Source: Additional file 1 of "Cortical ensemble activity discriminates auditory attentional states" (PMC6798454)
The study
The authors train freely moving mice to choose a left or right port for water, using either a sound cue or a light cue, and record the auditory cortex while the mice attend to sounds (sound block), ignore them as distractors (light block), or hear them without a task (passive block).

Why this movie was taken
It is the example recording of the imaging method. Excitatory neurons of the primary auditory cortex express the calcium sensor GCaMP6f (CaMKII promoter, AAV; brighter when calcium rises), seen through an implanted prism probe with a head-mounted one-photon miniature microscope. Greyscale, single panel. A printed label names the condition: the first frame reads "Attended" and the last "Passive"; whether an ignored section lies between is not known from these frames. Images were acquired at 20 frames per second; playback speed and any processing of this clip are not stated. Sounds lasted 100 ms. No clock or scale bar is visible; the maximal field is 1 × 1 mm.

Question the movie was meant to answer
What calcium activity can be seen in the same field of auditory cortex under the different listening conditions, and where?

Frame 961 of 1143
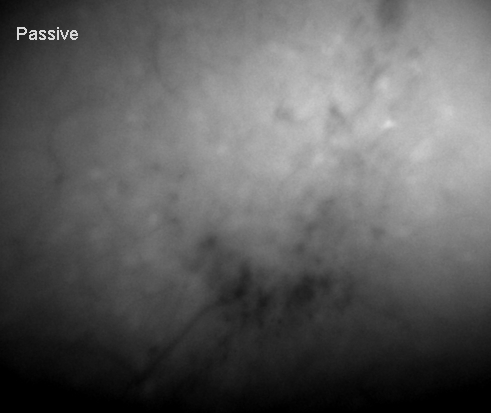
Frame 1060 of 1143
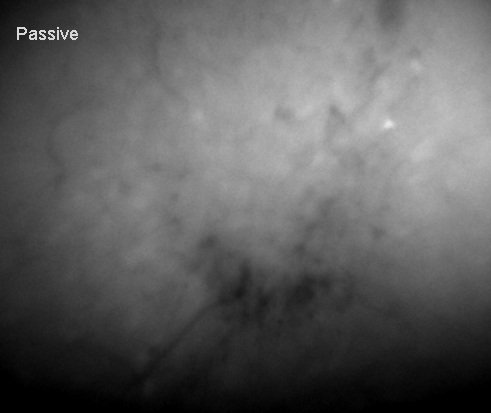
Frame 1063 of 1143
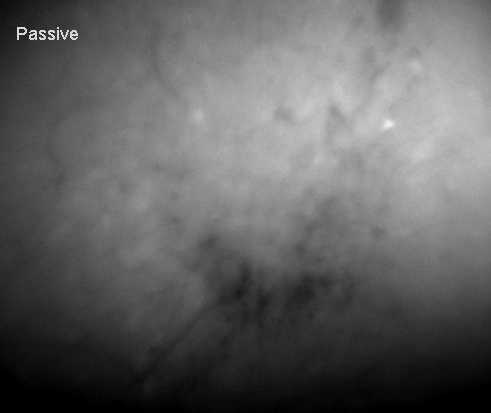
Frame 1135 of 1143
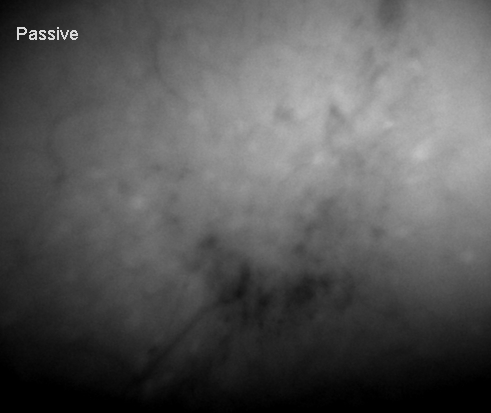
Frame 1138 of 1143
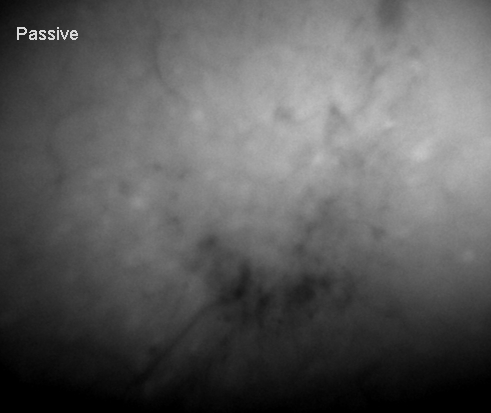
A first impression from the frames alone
Passive rises centred on the vessel end recur at nearly regular intervals. Seen: the rises centred here peak near frames 853, 919, 995, 1069 and 1139, so successive gaps are about 66, 76, 74 and 70 frames. The peaks listed for the attended section (47, 95, 160, 182) and ignored section (417, 457, 545, 605) are much less even. Inference: if playback is near real time, the passive spacing is about 3.5 s. That would fit a sound schedule run by a timer in the passive block, with self-paced trials in the task blocks, and would make this one spatial class of rise the likely sound response. A slow internal rhythm would also fit. Caution: other passive rises (near 829 and 891) break the series, the class was chosen after viewing, there are only four intervals, and the last peak lies close to the end of the clip.

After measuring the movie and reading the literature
Passive brightenings match the sound timer
While the mouse listens without a task, one part of its hearing cortex brightens five times at gaps of 3.3 to 3.8 seconds (if the clip runs at its recording rate), which fits the sound every 3 to 4 seconds given in the paper's Methods, though the clip carries no sound marks to prove the link and a sixth expected brightening is missing.

What cannot be done comes first. The clip has no sound marks, log or frame rate, so no rise can be tied directly to a sound. And one expected rise is missing: if sounds came at most 80 frames apart, one was due at 769-789, yet none of 96 tiles rises at 771-791.

What is seen is clear. The vessel-end region has five large rises in the passive section, steepest at 849, 915, 991, 1061 and 1137, so 4 of 4 gaps lie between 66 and 76 frames. Their slopes, 13.4-24.6, stand well above the next at 7.1. The rises reach the dim left flank in 5 of 5. Without choosing a region, the five steepest passive rises have gaps of 60-80 frames in 50 of 77 tiles, and in none in either task section. Random times give this in 0.0003 of draws, or up to 0.010 if events must keep 50 frames apart. A looser whole-field search, allowing twelve rises, also finds two chains in the attended section, so the contrast is strong but not absolute. Drift is below 0.5 px.

The paper then supplies the explanation. Its Methods say 20 frames per second and, in the passive block, a 100-ms sound every 3-4 s: 60-80 recorded frames. Task trials were started by the mouse. The scatter of the gaps fits a random 3-4 s timer, and Fig. 2e shows cells rising at lines I measure as 3.1-3.7 s apart. The rise time suits the passive curves in Fig. 3a, though the decay here looks faster.

I put about 85 % on an ordinary sound response paced by the timer. An internal rhythm is the main rival. Whether the glow is hearing itself or a movement set off by the sound is untested.

The spatial class is real but looser than the reader hoped. Four events match the mean of the others at 0.88-0.94, but 1061 only at 0.68, with some brightening on the right side too; the same map appears in the ignored section at 529 (0.88). So this map need not be unique to the passive section.

The nearest known result is the source paper itself: the schedule and sound-locked cells are there. Left as new is only that the regional brightening of this example movie keeps the schedule. That is useful to a viewer, but ordinary, and it rests on five events in one mouse.

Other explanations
(1) Slow internal rhythm: fits the missing rise at 769-789 and the non-matching rises at 815, 827, 885; against, all four gaps fall in the published sound window and task sections lack the train; about 0.08. (2) Chance with a class chosen after viewing: 0.0003 to 0.010 depending on the minimum spacing assumed, and a looser whole-field search also finds two such chains in the attended section; against, many unselected tiles show it only in passive; about 0.05. (3) Movement or arousal triggered by the sound: still sound-timed, cannot be separated here. (4) Lamp, motion or splice artefact: shift under 0.5 px and a non-uniform map that varies between events; about 0.02. (5) Another playback speed, so the seconds match by luck: not excluded; rise time argues weakly against it, decay does not help.

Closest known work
Nearest is the source itself, PMC6798454 (opened, full text): the schedule and sound-locked cells are reported there; left as new is only that the regional glow in the example movie keeps that schedule. PMC12630032 (opened, passages): widefield GCaMP6f in mouse auditory cortex brightens at tone onset in maps; same kind of response, other preparation, no task. PMC12866753 (opened, passages): awake evoked and spontaneous activity in mouse auditory cortex are distinct; loosely like the different maps of rises here, but at single-cell level with known sound times.

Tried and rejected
Sixth sound at 769-789: looked for in 96 tiles, none. Single-cell locking: 5 spots in at least 4 of 5 events against 0-2 for shifted passive times, but random times in the attended section give mean 2.6, maximum 5, so it does not support the claim. A bright cell near x198,y70 rises with later events only. Autocorrelation of slope: passive 74 frames (0.36), but also attended 86 (0.27) and ignored 104 (0.25), so weak. Six steepest rises per tile: no train. My earlier statement that the right side stays out was too strong: it is small in two events and 8.7 % at 1061. A second tone class as the reason for the 1061 map: not testable.

